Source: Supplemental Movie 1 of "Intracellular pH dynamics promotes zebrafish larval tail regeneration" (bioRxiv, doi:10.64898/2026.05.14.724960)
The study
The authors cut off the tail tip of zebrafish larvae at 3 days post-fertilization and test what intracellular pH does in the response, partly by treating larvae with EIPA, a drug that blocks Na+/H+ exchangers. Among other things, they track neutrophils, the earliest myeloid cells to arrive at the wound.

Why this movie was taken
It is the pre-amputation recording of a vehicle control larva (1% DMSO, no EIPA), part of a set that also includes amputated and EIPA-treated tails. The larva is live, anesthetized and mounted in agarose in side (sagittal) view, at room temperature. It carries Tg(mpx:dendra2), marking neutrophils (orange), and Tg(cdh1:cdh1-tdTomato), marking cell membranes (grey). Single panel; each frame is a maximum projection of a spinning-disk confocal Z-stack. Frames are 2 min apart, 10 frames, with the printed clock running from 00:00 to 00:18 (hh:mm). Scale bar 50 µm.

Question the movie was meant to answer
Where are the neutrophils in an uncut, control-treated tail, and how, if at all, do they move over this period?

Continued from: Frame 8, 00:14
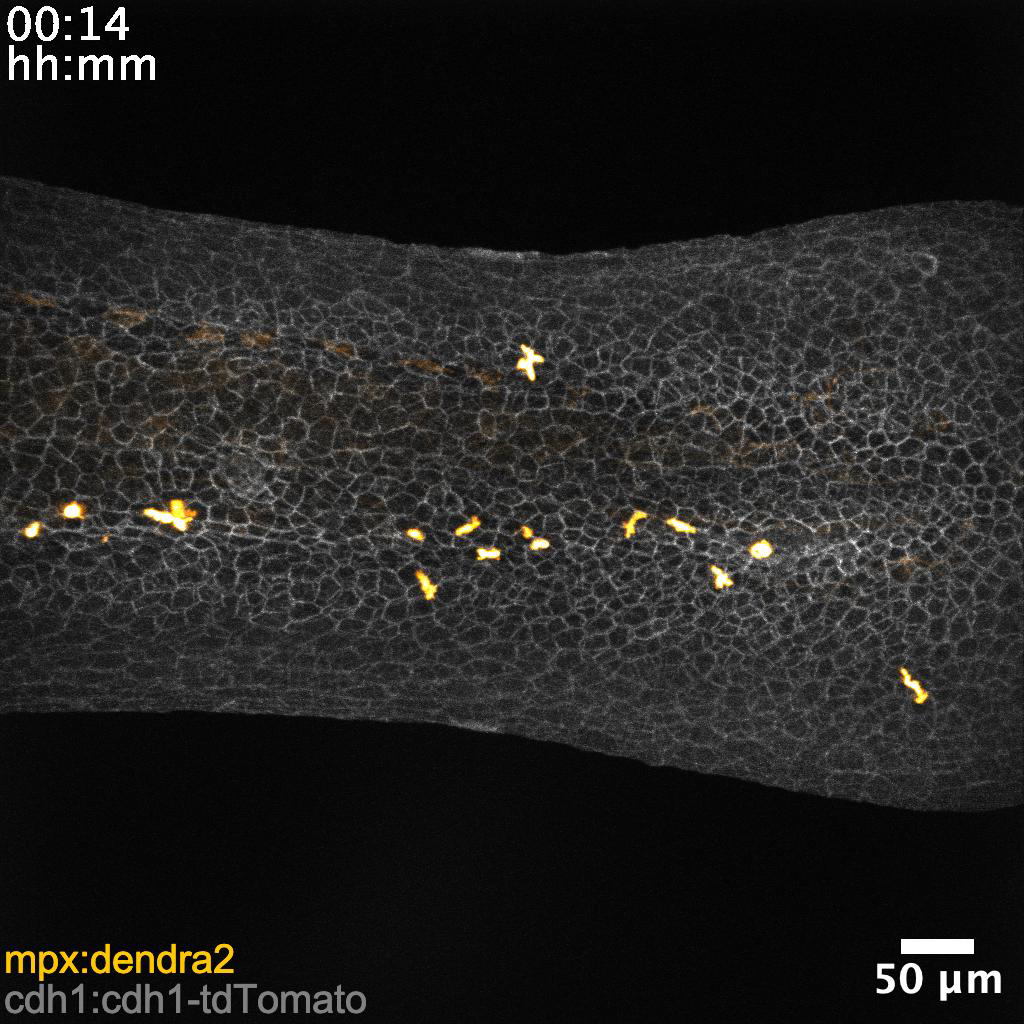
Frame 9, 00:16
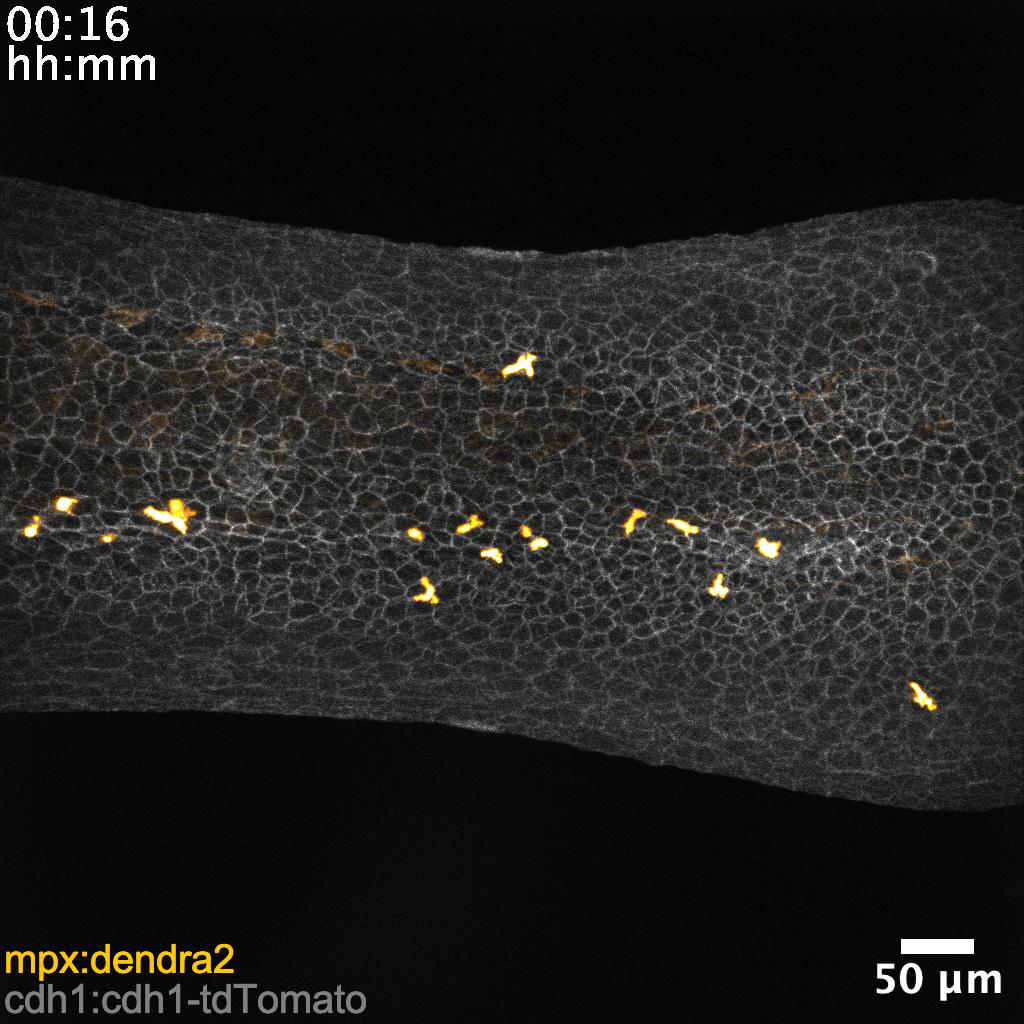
The neutrophils mostly reshape in place this interval, so patrolling slows without acquiring a shared direction. The fin-fold cell is the clearest traveller. It keeps its tailward and ventral course for a third interval, about 10 µm, and shortens slightly as its thin headward end catches up, consistent with rear contraction. One cell sustaining this heading is not recruitment.

The dorsal cell pushes a thick lobe about 10 µm headward and ventrally while its other arms pull closer. A new front is probably winning, though the cell body has moved only about 6 µm. The rounded body beside the caudal neuromast-like cluster becomes angular and shifts about 6 µm tailward without splitting, so it remains unclear whether it is two cells. Just ventral to it, the neutrophil that has been leaving the row moves ventrally for a third interval, about 8 µm, and trails a narrow dorsal extension.

The cell that crossed the row and elongated ventral to it now bends and branches, moving only about 6 µm, which suggests its polarity is loosening. Near the anterior end, a faint spot brightens, perhaps a neutrophil rising from deeper tissue. The epidermis stays intact.

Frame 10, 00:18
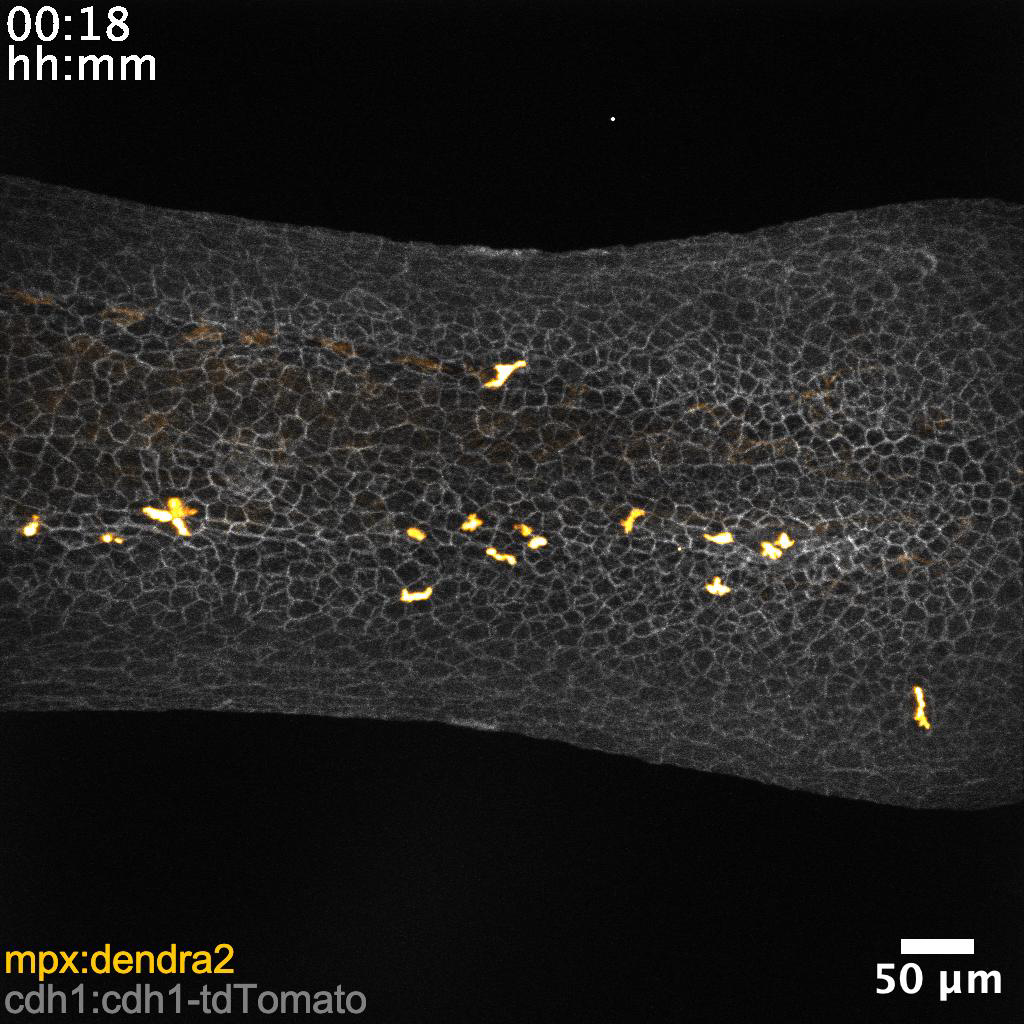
Patrolling picks up again in the uninjured tail, still without a shared direction. The elongated neutrophil just anterior to the caudal neuromast-like cluster runs about 27 µm tailward (13-14 µm/min), with a thick end leading and a taper behind. The dorsal cell goes about 12 µm headward and ventrally, its arms resolved into one stretched axis, so the lobe seen at 00:16 did become the front. The fin-fold cell straightens and turns ventrally; its front gains about 13 µm while its rear moves only about half as far, so contraction probably lags protrusion.

The rounded body beside the neuromast-like cluster now shows two partly separated lobes, favouring two touching cells over one. The cell that crossed the row stops descending and stretches to about 25 µm along the head-tail axis. A bright anterior neutrophil vanishes without a visible track, perhaps into deeper tissue or the circulation. The anterior cluster stays put.

Over 18 minutes, most neutrophils remained along the ventral trunk, mixing pauses, reversals and short runs. Two left the row ventrally: one, probably the same cell throughout, ended about 80 µm from its start, the other about 30 µm. With the epidermis intact throughout, none gathered at a fin edge: baseline surveillance rather than recruitment.

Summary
In this uncut larval tail, an intact E-cadherin-outlined epidermis covers a small resident neutrophil population. Most cells stay along the ventral trunk, in a position fitting the caudal hematopoietic tissue and vessels. They crawl probably by actin-driven protrusion at the front and myosin contraction at the rear, switching between many-armed pauses and single-fronted runs.

From 00:02 to 00:08, two neutrophils beside the caudal neuromast-like cluster repeatedly meet and part. The fin-fold cell travels headward until 00:08, becomes many-armed at 00:10, then returns tailward and ventrally. The most caudal row cell goes headward from 00:02, fastest between 00:08 and 00:12 (about 16 µm/min), and seems to join a neighbour by 00:14; two lobes at 00:18 support two touching cells. One neutrophil starts above the row, enters it by 00:04, leaves its ventral side by 00:08 and ends about 40 µm ventral to it; it dims at 00:08–00:10, so its identity there is probable rather than certain. A second leaves the row ventrally from 00:10 on. The dorsal cell creeps headward, pauses and moves headward again. From 00:16 to 00:18 another cell runs tailward at 13–14 µm/min. The anterior cluster only reshapes. Without visible epithelial damage, this behaviour fits local surveillance.

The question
Neutrophils lie mainly in a row along the ventral trunk, with one near the dorsal muscle margin and one in the ventral fin fold. Some barely travel; others crawl about 10–30 µm in two minutes, with pauses and reversals. Two leave the row ventrally, while the caudal runner and the dorsal cell end headward, so the tail as a whole has no common direction and nothing gathers at a fin edge. By contrast, in the companion amputated DMSO recording cells have gathered at the cut edge by 00:38. Location is clear at 00:00 and 00:18; movement is shown by the fin-fold cell at 00:04, 00:10 and 00:14, the caudal runner at 00:10–00:12, and the row-crossing cell at 00:02–00:14.

The movie answers the question clearly for visible cells in this larva, but only partly overall: it covers 18 minutes, omits the tail tip, and projection hides depth and vessel boundaries. It cannot show what EIPA does.

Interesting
Neutrophils in the same quiet tail explore very differently. After drift correction, the fin-fold cell ends only about 15 µm from its start despite roughly 100 µm of travel. The row-crossing cell travels a similar distance but ends about 80 µm away, mostly ventral, and the dorsal cell ends about 50 µm headward. Tissue structure or vessels may guide the straighter paths. The displacements are fairly certain, the cause is not; longer, depth-resolved tracking with muscle and vessel markers would test it.

The anterior cluster stays in place while other neutrophils run. It could be a retained or maturing group, or cells held by niche signals: in other work Cxcl12–Cxcr4 signalling retains neutrophils in the caudal hematopoietic tissue (PMC6684839). Its stability is clear, the explanation speculative. Blocking Cxcr4 and photoconverting the cluster's Dendra2 would show whether its cells can leave.

The caudal end of the row empties as its last cell moves more than 80 µm headward and stops beside another at the neuromast-like cluster. This may be chance or local attraction. The movement is fairly certain, attraction weakly supported. Tracking many larvae with and without neuromasts, using depth-resolved stacks, would distinguish them.

